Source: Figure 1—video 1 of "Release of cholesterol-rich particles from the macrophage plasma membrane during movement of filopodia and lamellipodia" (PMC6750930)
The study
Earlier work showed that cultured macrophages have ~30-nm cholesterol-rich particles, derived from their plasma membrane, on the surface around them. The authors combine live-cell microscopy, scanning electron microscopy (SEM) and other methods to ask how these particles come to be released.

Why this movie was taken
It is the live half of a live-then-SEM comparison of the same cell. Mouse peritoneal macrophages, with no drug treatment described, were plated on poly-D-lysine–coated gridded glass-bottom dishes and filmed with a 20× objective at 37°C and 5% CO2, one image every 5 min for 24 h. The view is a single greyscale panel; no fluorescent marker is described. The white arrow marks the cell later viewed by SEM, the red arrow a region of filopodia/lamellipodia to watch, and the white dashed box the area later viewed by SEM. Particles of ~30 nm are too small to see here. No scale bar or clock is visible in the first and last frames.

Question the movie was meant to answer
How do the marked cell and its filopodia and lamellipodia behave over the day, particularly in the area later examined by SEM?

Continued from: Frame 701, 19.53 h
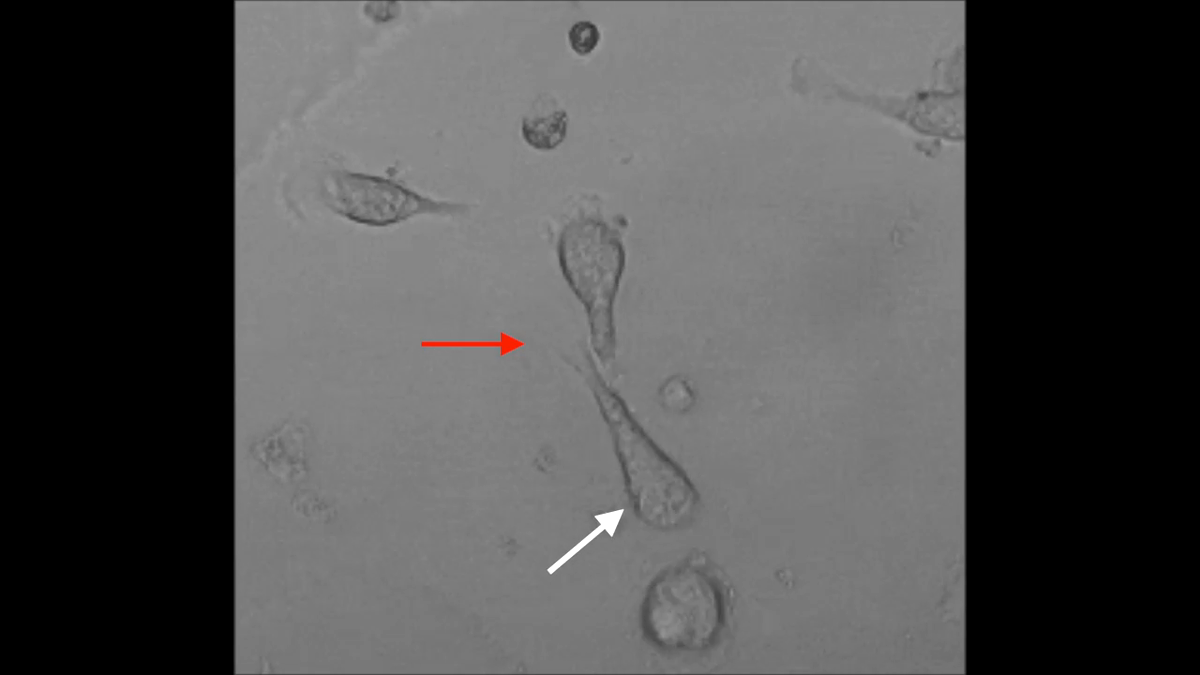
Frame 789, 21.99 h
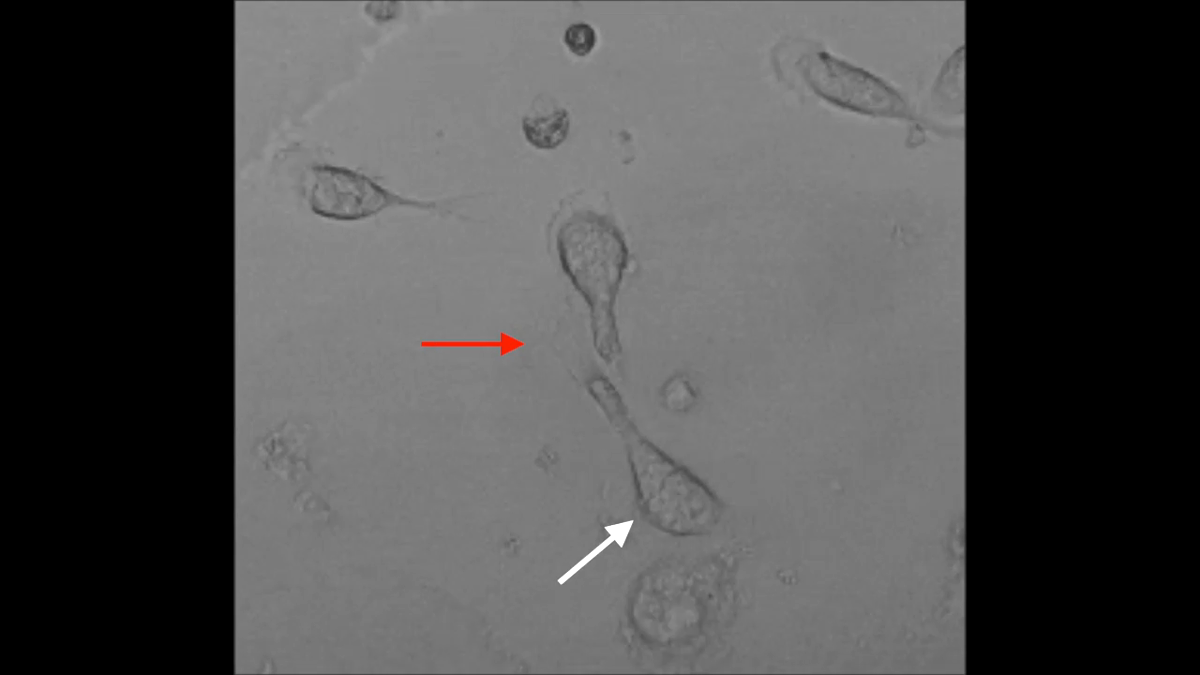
A broad, very thin sheet spreads across the glass near the red arrow and withdraws, while the marked macrophage's thicker upper process folds in and is remade. The neck ruffles broadly at 19.95 h, narrows, and shortens by 20.76 h, with fine strands ahead of it. Streaks then move outward from its tip: beside the neck at 21.15–21.21 h, beside the neighbour's stalk at 21.32–21.38 h, and by 21.49 h as one curved edge that runs back to the marked cell's tip, now collapsed into a refractile fold. Streaks that advance and join into an outline fit the margin of a thin lamellipodium better than fibres left behind. It probably belongs to the marked cell, although the neighbour could contribute its upper part. The outline breaks up by 21.71 h and only faint streaks remain at 21.99 h, when the neck is out again. The body slips slightly away from the neighbour, so contraction probably works against these attachments.

The far-edge macrophage moves its body into its long process between 20.76 and 21.99 h, behind a broad lamellipodium, trailing a thin tail. The lone macrophage creeps farther from the pair, its anchored tail thinning and fraying into fine strands.

The large lower cell ruffles broadly on and off from 20.04 h, is crisply round again at 21.38 h, and ends broad and ragged, so its spreading is still cyclic.

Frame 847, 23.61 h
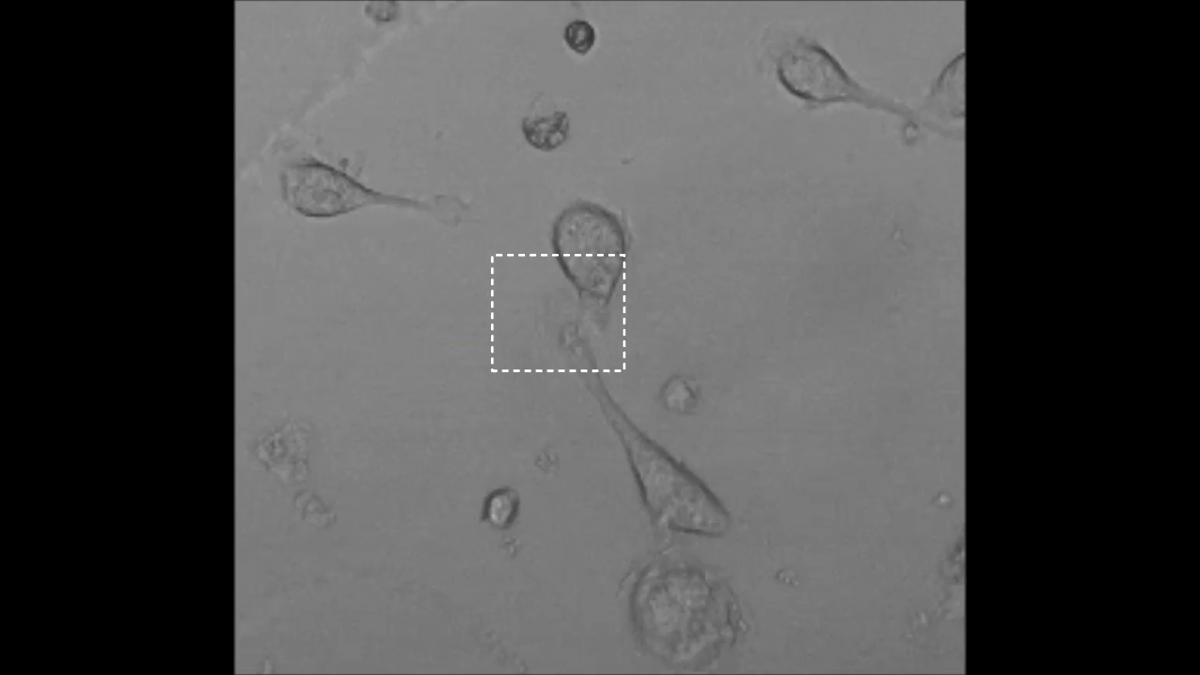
The marked macrophage has rebuilt its upper process and is holding it out at the red-arrow region, so the area now boxed for SEM is still being remodelled. The process lengthens between 21.99 and 22.27 h, then stays out while its tip repeatedly folds and unfolds against the end of the neighbour's stalk. The body hardly retreats, so renewed protrusion best explains the initial extension; adhesions probably then keep the process taut and thin. The neighbour's stalk shortens to a faint, broad sheet as this tip arrives alongside. Contact may have triggered that, but its own contraction could too. The boxed glass has thus been visited by membrane from both cells, and any particles found there need not come from the marked cell alone.

The large lower cell spreads broadly at 22.38–22.88 h, reaches up to the marked cell at 23.08 h, rounds up by 23.33 h, then frays again. The lone and far-edge macrophages creep away from thin tails; the lone cell's tail ends in a small fan, probably renewed ruffling.

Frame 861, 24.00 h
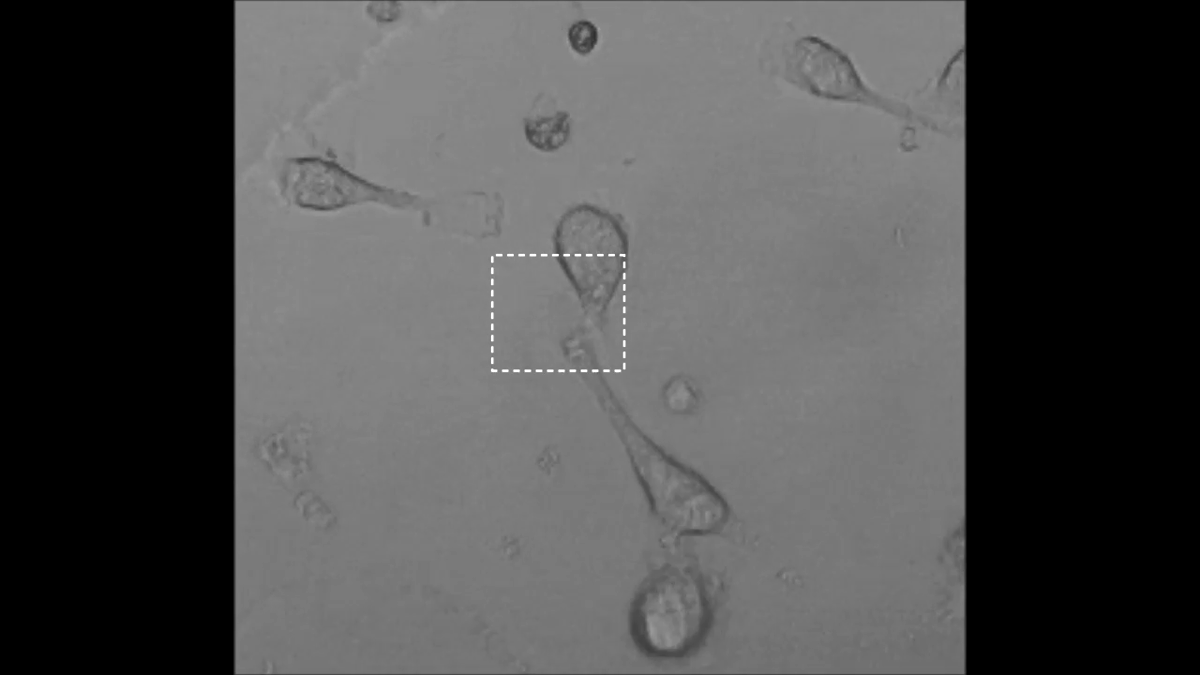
The marked macrophage ends the day still attached in the boxed area, with its long upper process held out and only its tip changing. The tip curls into a compact, refractile ring by 23.67 h, loosens, tightens at 23.86 h and partly reopens by 24.00 h, while the body hardly moves. This probably reflects actin ruffling at the tip while adhesions hold the neck taut. The neighbour's broad sheet narrows to a taper pointing at this tip, with its body still, so contact remains possible but unproven.

The large lower cell draws in its ragged margin from 23.83 h and is crisply round by 24.00 h, ending another reversible spread. As it pulls back, a short refractile bridge still lies between it and the marked cell's lower edge at 23.83–24.00 h, so the two may remain stuck together or joined by stretched membrane. The lone macrophage's small tail fan grows into a broad lamellipodium without the body following, confirming renewed protrusion there.

The SEM will therefore sample glass repeatedly covered and vacated by membrane. That history fits particles being left during retraction, but this movie cannot show their release.

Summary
Macrophages crawl by pushing out actin-driven sheets, anchoring them and contracting; adhesion and traction were not measured here. These cells began mostly round, and the marked one touched a neighbour. It protruded and withdrew veils within the first hour, flattened briefly at 1.73 h, then swapped fronts between its two ends. From about 4.4 h its body crept off the neighbour; a gap opened at 7.3 h, was briefly bridged at 7.65 h and widened. On the way it appeared to take up two stuck bodies, at 5.5–6.3 h and 14.5–14.9 h. Its upper end stayed active: it narrowed and ruffled, became a branched taper at 16.30 h with strands that came and went, folded briefly at 18.36 h, lengthened again by 18.95 h, collapsed at about 21.5 h while a broad thin sheet covered the glass beside it, and extended again. At 24.00 h a long, thin process still reached into the boxed area. Adhesions probably held this end while contraction and the opposite front moved the body. The neighbour became a teardrop with a changing stalk. The lone and far-edge macrophages became elongated and reversed direction, while the large lower cell repeatedly spread and rounded up.

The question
The movie answers the behavioural question clearly at the scale of sheets and larger processes, but only partly for filopodia. The marked cell moved away while its lamellipodia and upper process repeatedly extended, folded and withdrew across the later boxed glass (9.99, 16.30, 18.36, 19.53, 21.49 and 24.00 h). Fine strands appeared at 16.30, 17.13–17.33, 17.97–18.31, 18.47 and 19.53 h, but filopodia cannot be separated from retraction fibres, and the sheet at 21.49 h showed only by its edge, so others were probably missed. The neighbour's membrane also entered the box. This history is compatible with particles being left as membrane retracts, but the film cannot show particles, their release or which cell made them.

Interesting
1. A cell can leave material and collect it again. A knob on the lone macrophage's withdrawing tip became a fixed speck at 3.07 h; the cell's own lamellipodium drew it back at 10.9–11.3 h. I am confident of the sequence, not of whether the speck was membrane or picked-up debris. It is far larger than 30 nm; a membrane label would tell, and SEM counts may reflect release minus recovery.

2. An anchored tail can become a new front. The lone macrophage's tail fanned out from 17.86 h and its body followed by 18.98 h; its new tail fanned again by 24.00 h. Adhesions there may seed actin assembly. I am confident of the reversal, less of the cause; image actin and paxillin, and locally activate Rac.

3. Spreading stays reversible for a day. The large lower cell spread and rounded up repeatedly, and was round again at 24.00 h. Weak adhesion to poly-D-lysine or pulsed contractility could explain this; a blebbistatin-treated cell filmed in the same study kept a broad sheet, which favours contractility. The cycling is fairly clear, its cause uncertain, and focus affects the rim; compare fibronectin coating, with reflection imaging of contacts.

4. The separated pair stay aligned. The neighbour's stalk and the marked cell's process kept pointing at or passing each other from about 7.65 to 24.00 h. A hidden tether, contact signalling or shared membrane tracks are possible. My confidence is low; label each membrane differently, cut the gap by laser, and check by SEM.

